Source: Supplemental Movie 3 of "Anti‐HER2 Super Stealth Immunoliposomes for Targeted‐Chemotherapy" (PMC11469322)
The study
The authors make PEG-coated liposomes for delivering doxorubicin and compare three kinds in cultured cells, zebrafish and rodents: untargeted (SL), carrying trastuzumab Fab' fragments against HER2 on single-lipid PEG anchors (SIL), and carrying the same Fab' on two-lipid PEG anchors (SSIL2).

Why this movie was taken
It is one of three live confocal movies of liposomes with living cells. The cells are LINTERNA SK-OV-3, a green fluorescent human ovarian cancer line; SKOV3 is HER2-positive. Red is DiD, a dye labelling the liposomes. Single view, both colours overlaid. Which liposome this file shows is not stated; SSIL2 is likely from the order of the movies, but this is unsure. Whether these liposomes also carried doxorubicin is not stated. Time-lapse confocal, 40x; the methods say images were acquired periodically for 24 h. The frame interval is not given, and there is no printed clock or scale bar. 346 frames.

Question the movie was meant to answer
Do the labelled liposomes associate with or enter the cells, and if so when, where and how much?

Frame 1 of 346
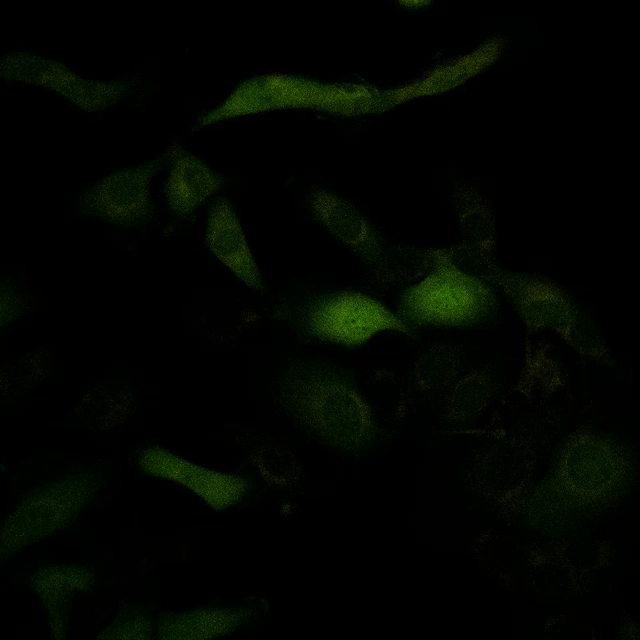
These are SK-OV-3 ovarian carcinoma cells, living, adherent and sparsely spread, some spindle-shaped and others broad and flattened. They make a fluorescent reporter protein that fills cytoplasm and nucleus, and its brightness differs widely between neighbours, probably because each cell expresses a different amount and lies differently in the optical section. SKOV3 cells are known to carry abundant HER2, a receptor tyrosine kinase that stays mostly at the plasma membrane and is internalised slowly. Liposomes bearing several trastuzumab Fab' fragments could bind many receptors at once, cluster them and be drawn into endosomes and then lysosomes; untargeted PEG-coated liposomes should adhere far less. The movie tests which of these happens by following DiD, which reports the liposome lipid but not any drug. Which liposome is present is not certain.

At the start, the cells have no clear liposome load: no DiD rim outlines their membranes and no bright DiD puncta stand out inside them. Several cells show a weak, grainy signal around a darker nucleus, in the region of endosomes, lysosomes and mitochondria. This could be autofluorescence, reporter bleed-through or a trace of early DiD, and one frame cannot separate them. It serves as the baseline for judging later uptake.

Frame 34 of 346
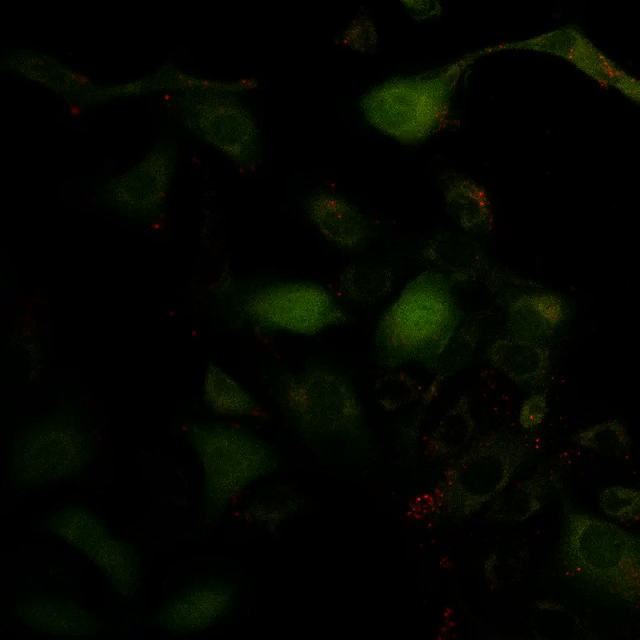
Liposomes are now collecting on the cells and probably starting to enter them. DiD puncta were only scattered and faint at first, then multiplied over roughly the last third of the interval. They sit at cell margins, along thin processes and, in a few cells, in groups beside the nucleus, while the nuclei stay largely clear. That pattern fits patchy surface binding followed by delivery into endosomes, but one optical plane cannot separate internalised liposomes from those lying above or below the cell. No continuous membrane rim forms, and loading is uneven: the brightest reporter cells carry few puncta. Some puncta lie in apparently cell-free gaps, and the densest cluster borders dim cells, so it may be on an almost reporter-negative cell or stuck to the substrate.

The weak perinuclear grain persists separately from these puncta, making early DiD a less likely source. The cells stay motile: one upper spindle cell has drawn into a teardrop, still joined by a thin strand to its departing neighbour.

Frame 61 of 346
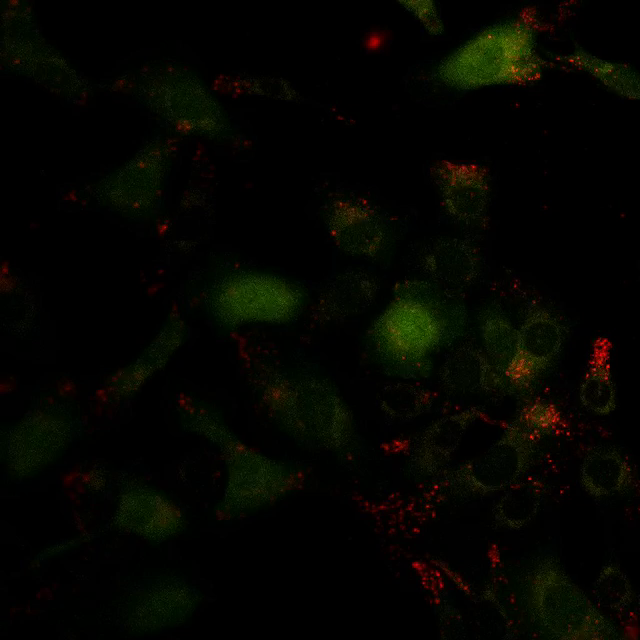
The cells are steadily gaining liposomes and gathering them on one side of the nucleus. In two dim cells near the centre, the few DiD puncta become a dense group beside the nucleus over successive frames, and the upper cell's group spreads into a cap reaching its edge. Puncta that stay with a moving cell are firmly attached or inside it. The perinuclear part suggests endosomes and lysosomes gathering near the centrosome, while the edge cap could still be surface-bound. Nuclei remain clear, and no continuous membrane rim appears.

The bright teardrop cell travels along its strand toward its neighbour, with puncta accumulating at its front. This weakens the earlier impression that bright reporter cells load poorly, though two central ones still carry few. The lower clusters in apparent gaps spread and rearrange into elongated bands, favouring thin or reporter-poor cells over inert deposits. Isolated large DiD blobs that appear briefly are probably drifting aggregates. Uptake fits HER2 targeting but, without an untargeted control, does not prove it.

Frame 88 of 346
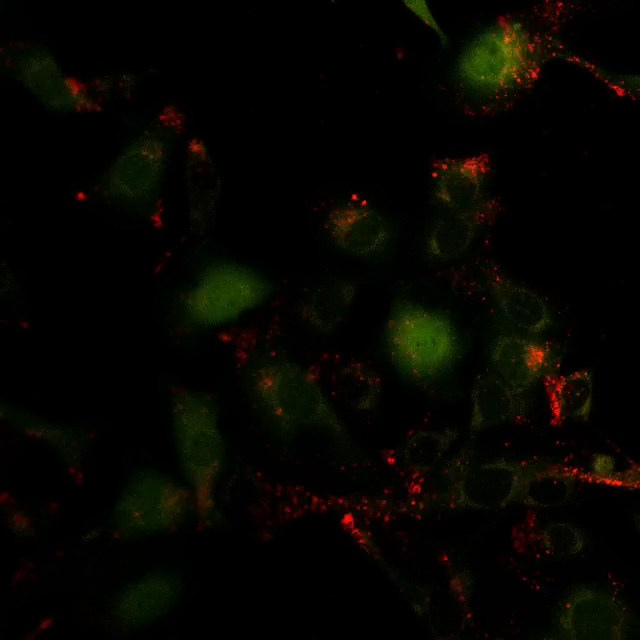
The cells are concentrating their liposomes into polarised groups and carrying them along as they move. The clearest case is a dim cell on the right: its DiD load narrows into a tapered pole beyond the nucleus, then slides about a quarter turn round to the adjoining flank as the cell changes shape, part hugging the nucleus while a stream of puncta runs down the edge. Because the load stays with the cell throughout, it is cell-associated, either as endosomes following the cell's changing polarity or as a surface cap carried by cortical flow. A neighbour's perinuclear group also tightens, which favours endosomes and lysosomes collecting there.

Faint cytoplasm now links the lower puncta field to a dim nucleus, strengthening the view that much of it lies on or in a stretched, reporter-poor cell. The bright former teardrop rounds up while its nucleus-facing puncta multiply, and the adjoining cell's thin process becomes studded with them. The two bright central cells still hold few. Nuclei stay clear, and I see no widespread cell death, although a small rounded body of uncertain origin appears on the lower right.

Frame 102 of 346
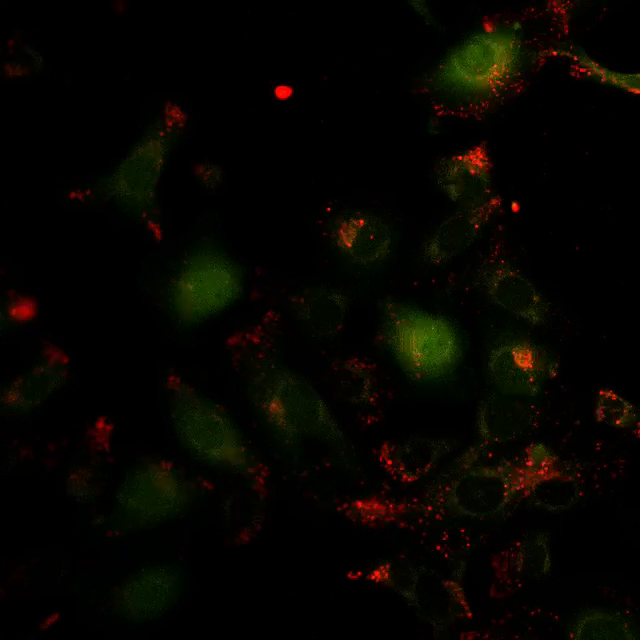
The cells are retracting long processes and hauling the attached liposomes back toward their bodies. At the lower right, a thin DiD-lined process shortens steadily into a blunt wedge, and its puncta end beside the two dim nuclei. This probably reflects actomyosin-driven retraction, which concentrates existing DiD without requiring new uptake. The small rounded body moves back with it, so it is probably attached to that cell.

The lower band also shortens late, after thinning to a strand, while a neighbouring process pulls its bright tip toward its cell body. Such coordinated shortening further supports these clusters being carried by cells rather than deposited on the substrate. In the cell that had swung its load, the DiD group spreads around the nucleus as the cell moves away; endosome dispersal or cell rolling could explain this. Its neighbour's juxtanuclear group becomes compact, consistent with endosomes and lysosomes clustering. Nuclei remain clear. One of the two bright central cells, poorly loaded until now, develops a faint juxtanuclear DiD patch. Most large new DiD bodies in cell-free space are probably drifting aggregates, but one settles beside a dim cell above the bright central one and stays there.

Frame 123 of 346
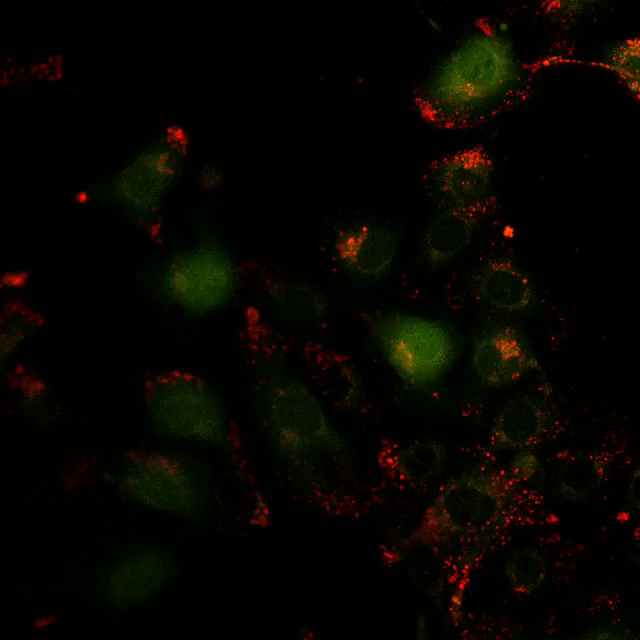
The cells are spreading their liposome loads around their nuclei and sorting out which cell carries them. At the lower right, the two dim nuclei move apart, and most of the DiD between them stays with the larger cell. Its band at the opposite end also breaks up and draws in, leaving many separate puncta around a clear nucleus. That layout suits endosomes dispersed through a respreading cytoplasm, though surface-bound liposomes could look similar in one plane.

Shape changes still move existing DiD: on the left, a spindle cell rounds up and its puncta become an arc along one margin. The bright upper cell gathers a similar crescent, while its neighbour's process thins to a DiD-studded thread.

The bright central cell's juxtanuclear patch becomes distinct. Its DiD signal relative to reporter is about twice that of the rest of the cell, where at the start the ratio was uniform. Reporter bleed-through would keep a fixed ratio, so slow liposome loading is the better explanation; a plane above or below the cytoplasm remains possible. Other juxtanuclear groups persist, so there is no sign of the lipid label being cleared. Nuclei stay clear, and I see no clear cell death.

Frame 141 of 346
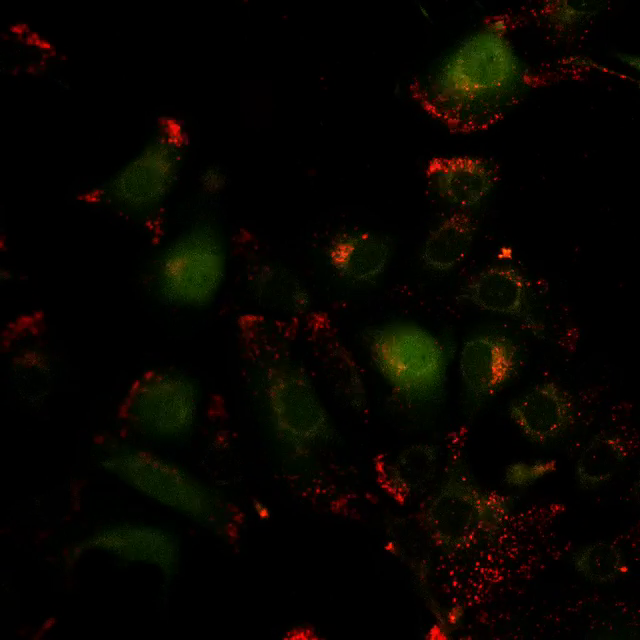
The cells are mostly redistributing liposomes they already carry, into two contrasting arrangements. At the lower right, the large dim cell spreads a fan-shaped sheet to one side of its nucleus, and its DiD puncta scatter across it as separate spots. This one-sided layout could be endosomes in a broad lamella or liposomes on its surface, so it weakens my earlier reading of endosomes dispersed around the nucleus. By contrast, the cell beside the bright central one packs its puncta into a compact mass against one flank of its nucleus, which fits endosomes and lysosomes gathering near the centrosome.

Elsewhere DiD stays peripheral: a triangular cell on the left carries it at its three corners, and upper cells along one edge. On the lower left, a DiD-lined strand disappears, leaving a bright remnant, probably torn or retracted, while nearby cells elongate. The small rounded body stretches into a wedge with a DiD tip, suggesting a small cell or cell fragment rather than debris. Nuclei stay clear.

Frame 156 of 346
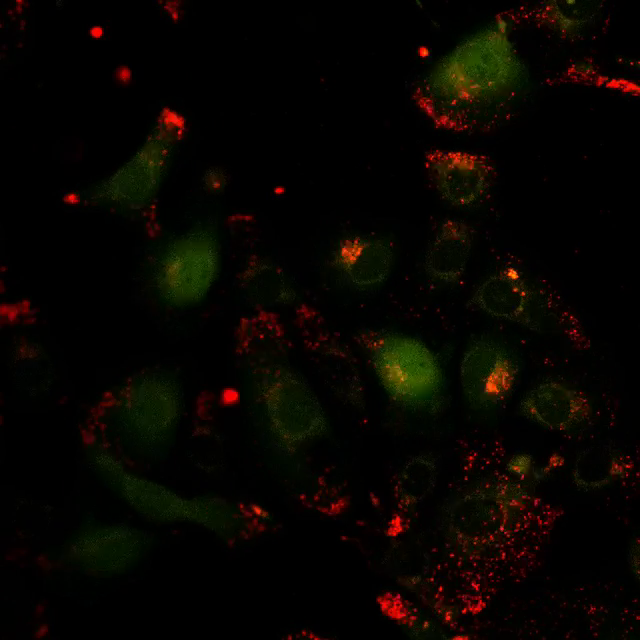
The cells are still gaining liposomes, with the DiD total in the field's interior up by nearly a fifth, while drawing attached ones inward and pushing out new margins. The clearest case is the dim cell right of centre and above the bright one. The DiD body that had settled outside its visible cytoplasm as one of the drifting aggregates moves steadily inward, breaks into smaller clumps and ends against the nucleus. A cell can therefore collect such an aggregate as well as single liposomes. A neighbour's long peripheral band instead breaks up and gathers into a tip away from its nucleus. Actin-driven surface flow or process retraction could do both; dynein-driven endosome transport would fit only the inward case.

The large dim cell spreads a second side, where a narrow DiD-studded process opens into scattered puncta, suggesting its load spreads with the membrane or cytoplasm. The compact mass beside the bright central cell swings partway around its nucleus without dispersing, as expected for endosomes and lysosomes held near a moving centrosome. In the bright upper cell, some puncta now lie closer to the nucleus.

The small wedge rounds up and its DiD tip appears detached, so it may be a fragment. New isolated round DiD bodies still appear abruptly, suggesting drifting aggregates.

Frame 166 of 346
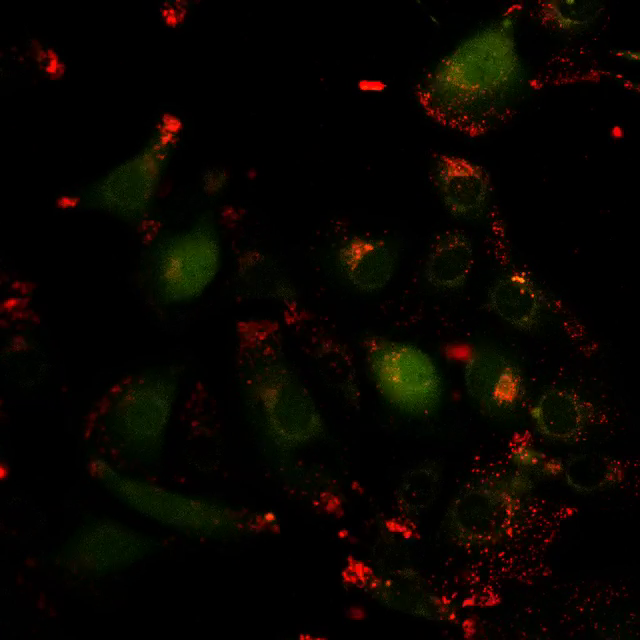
The cells are still reshaping their liposome loads as they extend and retract. The large dim cell draws one studded side together: scattered puncta collect into a cluster at its margin, beside the small rounded body, while its opposite margin gathers thicker clumps. Rearward membrane flow or edge retraction could do this, and it suggests many of these puncta are surface-bound or in thin cytoplasm. Just below, a DiD cluster advances away from that cell as faint cytoplasm appears behind it, indicating a separate, stretching cell loaded at both ends.

The dim cell right of centre keeps its inward-moved cluster against the nucleus, while a chain of puncta now spans the gap between it and the dim cell below the bright upper one, probably along a new process from one of them. The compact mass beside the bright central cell stays juxtanuclear, consistent with retained endosomes and lysosomes. In that bright cell, the patch now resolves into distinct puncta, which further favours slow uptake over bleed-through. Nuclei stay clear.

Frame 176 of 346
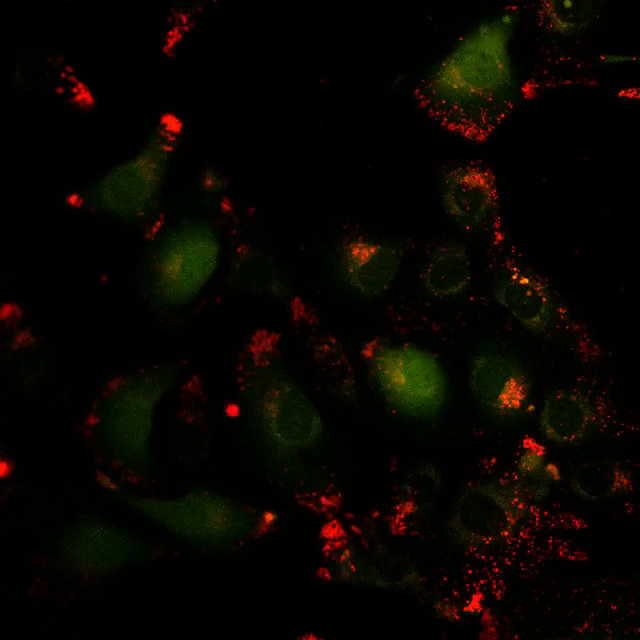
The cells keep extending and retracting, sorting liposomes into trailing, leading and perinuclear pools while the overall DiD load still rises. Along the bottom, the stretching cell's DiD cluster advances further from the large dim cell and splits into clumps, with faint, puncta-bearing cytoplasm following. This supports a separate moving cell with DiD at its front. The large dim cell re-extends its fan, drawing puncta into finger-like rows, probably along thin protrusions or ridges.

At the lower left, the spindle cell thins its tail and broadens its body toward its DiD-tipped end, as a migrating cell does when its rear retracts. In the dim cell below the bright upper one, the compact cap loosens around the nucleus and down one flank, consistent with endosome dispersal or surface flow.

The mass beside the bright central cell stays juxtanuclear, supporting a retained endosome–lysosome pool. In that bright cell the patch looks more diffuse, but it still has about twice the DiD-to-reporter ratio of the surrounding cytoplasm. Its puncta have probably blurred or shifted slightly in depth rather than gone, so slow loading remains the better explanation. Nuclei stay clear.

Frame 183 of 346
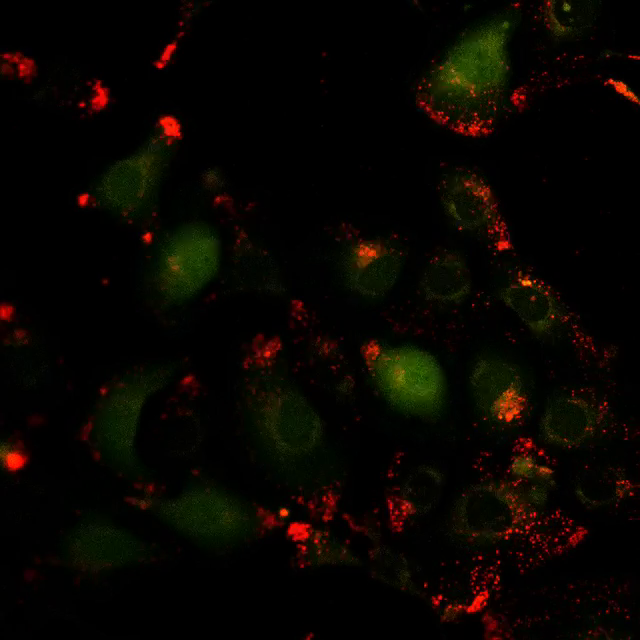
The cells are continuing to pull in their edges and carry attached liposomes with them, rather than visibly gaining many more. The large dim cell's finger-like rows of DiD draw together into a shorter, blunter fan with a clump at its outer margin, as expected if its lamella narrows and membrane or endosomes are swept along. Below the bright upper cell, the dim cell's remaining perinuclear cap streams down one flank into a tapered, DiD-tipped tail, while the puncta linking it to its neighbour thin out. That probably reflects a process detaching and retracting.

At the bottom, the stretching cell's leading cluster reaches the DiD-tipped spindle cell, its faint cytoplasm following. The spindle cell's tail shortens, leaving puncta near its former rear, either on a thin trailing fibre or shed.

The compact juxtanuclear mass hardly moves, again unlike the mobile peripheral pools and consistent with endosomes and lysosomes. The bright central cell's patch stays diffuse yet remains DiD-rich relative to its cytoplasm. Nuclei stay clear.

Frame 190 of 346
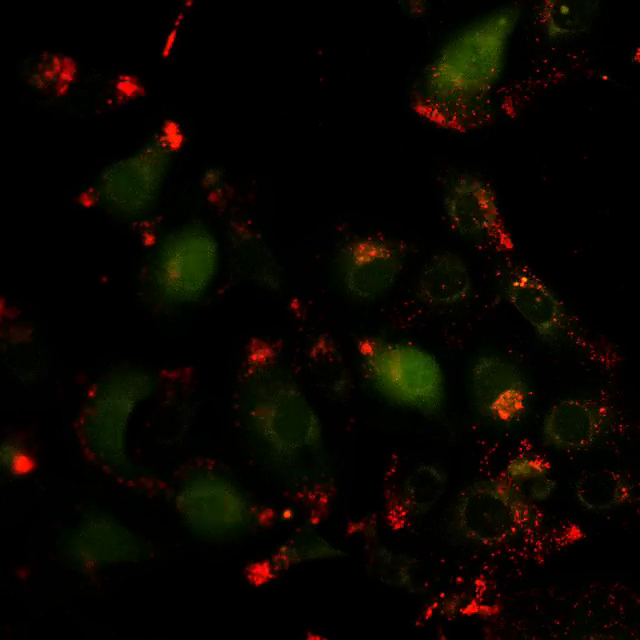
The cells are migrating past one another and taking their liposomes with them, which shows how firmly most of the DiD is held. At the bottom, the stretching cell does not stop at the DiD-tipped spindle cell: its leading cluster moves on beneath it in the plane, step by step, with faint cytoplasm behind. The spindle cell rounds up as its tail withdraws, and puncta now line its upper margin. At the upper left, two DiD clusters shift inward in the same direction, each with a trace of faint cytoplasm. They could be the ends of one reporter-poor cell or the loaded poles of two cells following each other.

The bright upper cell packs its scattered crescent into a denser edge band, consistent with cortical flow or edge retraction concentrating existing DiD. A brightly loaded process to its right thins and withdraws.

The compact juxtanuclear mass stays in place and resolves into packed clumps, still favouring retained endosomes and lysosomes. The bright central cell's patch remains diffuse. Nuclei stay clear.

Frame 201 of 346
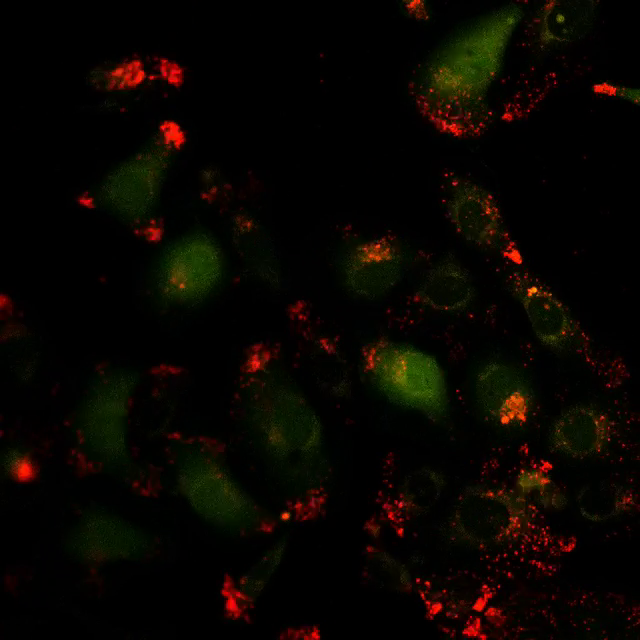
The cells are crawling with alternating stretch and contraction, reshaping their liposome loads. At the upper left, both DiD clusters keep moving the same way, but the rear one, with faint cytoplasm trailing behind it, travels faster and nearly closes the gap, while a separate patch of faint cytoplasm lies beside the front one. This favours two reporter-poor cells, one catching up with the other. At the right edge, a reporter-positive process enters with DiD packed at its advancing tip. Liposomes in front of cytoplasm again suggest surface clusters or loaded endosomes held in a protrusion.

In the bright upper cell, the dense edge band loosens into separate puncta across a broader base, so its packing was reversible. The rounded spindle cell elongates again. The bright central cell's edge cluster spreads along its margin, and its DiD-rich patch sharpens; loading is clear, but entry is still unproven in one plane. The compact mass beside it shows coarser clumps yet stays juxtanuclear, consistent with endosome–lysosome retention. Nuclei stay clear.

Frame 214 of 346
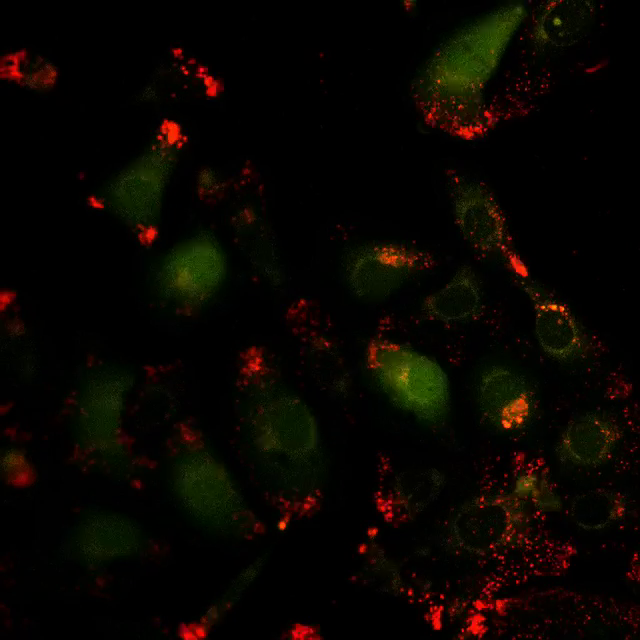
Two reporter-poor cells at the upper left meet and then part, each carrying its own DiD cluster. The rear cluster reverses, accelerates away and takes faint cytoplasm toward the field edge, while the front cluster continues the opposite way beside its own dim cytoplasm. Contact-triggered repolarisation could explain the reversal, though a cell splitting into fragments is not excluded.

At the right edge, the process that had entered with a DiD-packed tip withdraws, so loaded protrusions retract as well as advance. The lower-left stretching cell moves further behind its loaded front, thinning its rear. The spindle cell above it gathers its band of puncta into one end.

Around the nuclei, one central cell's group streams along a flank and a right-hand cell's puncta spread around its nucleus, consistent with endosome dispersal. The compact mass stays put, supporting a retained endosome–lysosome pool. Nuclei stay clear.

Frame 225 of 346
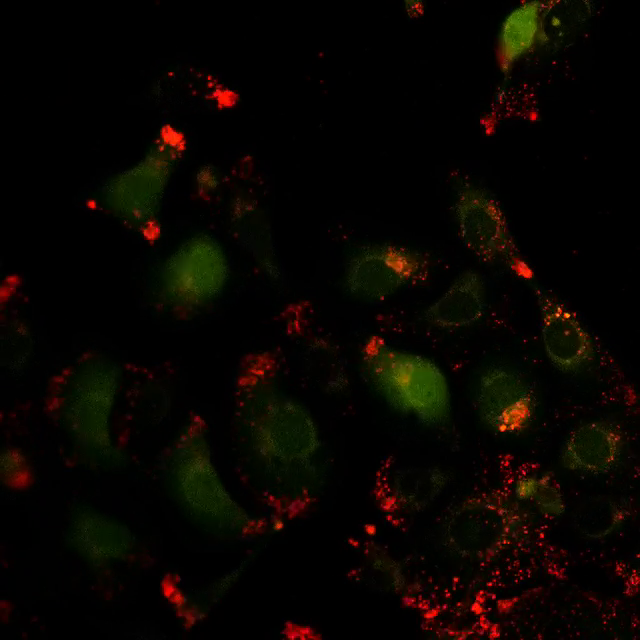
The bright upper cell abruptly lets go of its broad, liposome-loaded base and pulls itself in, taking that load with it. It narrows gradually at first, its scattered DiD puncta packing into a dense edge band. Then, within about three frames, it recoils to a small, brighter teardrop with a thin tail, and the compressed DiD band travels inward at its trailing end. The former base is left almost bare, so most of this load is firmly attached or internal. This looks like loss of adhesion followed by actomyosin recoil; the reporter probably brightens because the cell thickens. The band then fades to a blurred margin, perhaps because rounding lifts it out of focus. The puncta and clump still visible below lie on a neighbour's process that already abutted the base. Pre-division rounding or early injury is possible.

In a central cell, the group that had streamed along the flank tightens beside the nucleus, showing reversible endosome movement. The bright central cell similarly condenses its edge arc into one pole. At the upper left, the rear cell's cluster leaves the field while the other gathers its puncta at its front. The compact juxtanuclear mass persists, and nuclei stay clear.

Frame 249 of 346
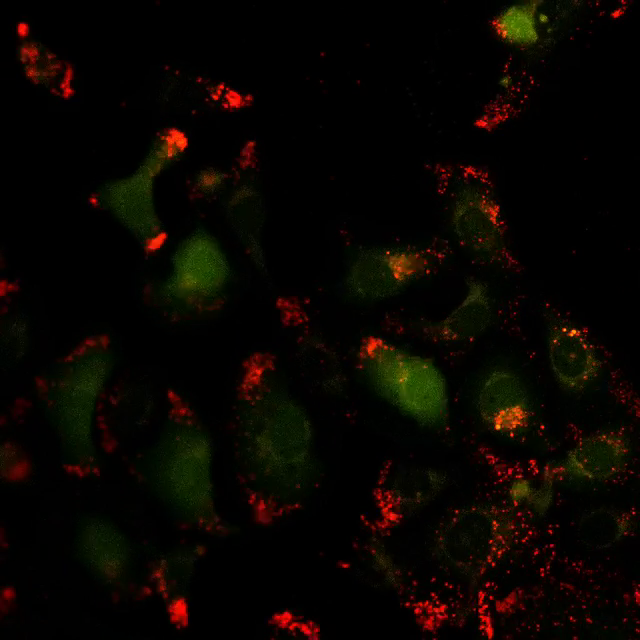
The cells are turning round and releasing their rear ends, and their liposomes move with them. The dim cell below the bright upper one withdraws its DiD-tipped tail from its neighbour while spreading a new margin on the opposite side, studded with puncta. This suggests reversed polarity, with liposomes held on the membrane or in endosomes rather than left behind. At the lower left, the stretching cell stays pinned at its rear, then lets go late and recoils toward its loaded front, as when adhesions fail under actomyosin tension. The bright remnant of the earlier torn strand, where that rear was pinned, appears to come away with it, so a loaded fragment may stick to another cell.

The bright upper cell remains contracted without dividing, and regains a clear DiD patch on its margin, so focus probably explained the earlier blur. The neighbour's DiD-studded process stays in place below it; a small reporter-positive body on that process is probably a piece of the bright cell's broken tail. A loaded, reporter-poor cell enters at the upper left, perhaps the one that left.

The compact juxtanuclear mass resolves into round clumps without dispersing, consistent with enlarged endosomes or lysosomes. Nuclei stay clear.

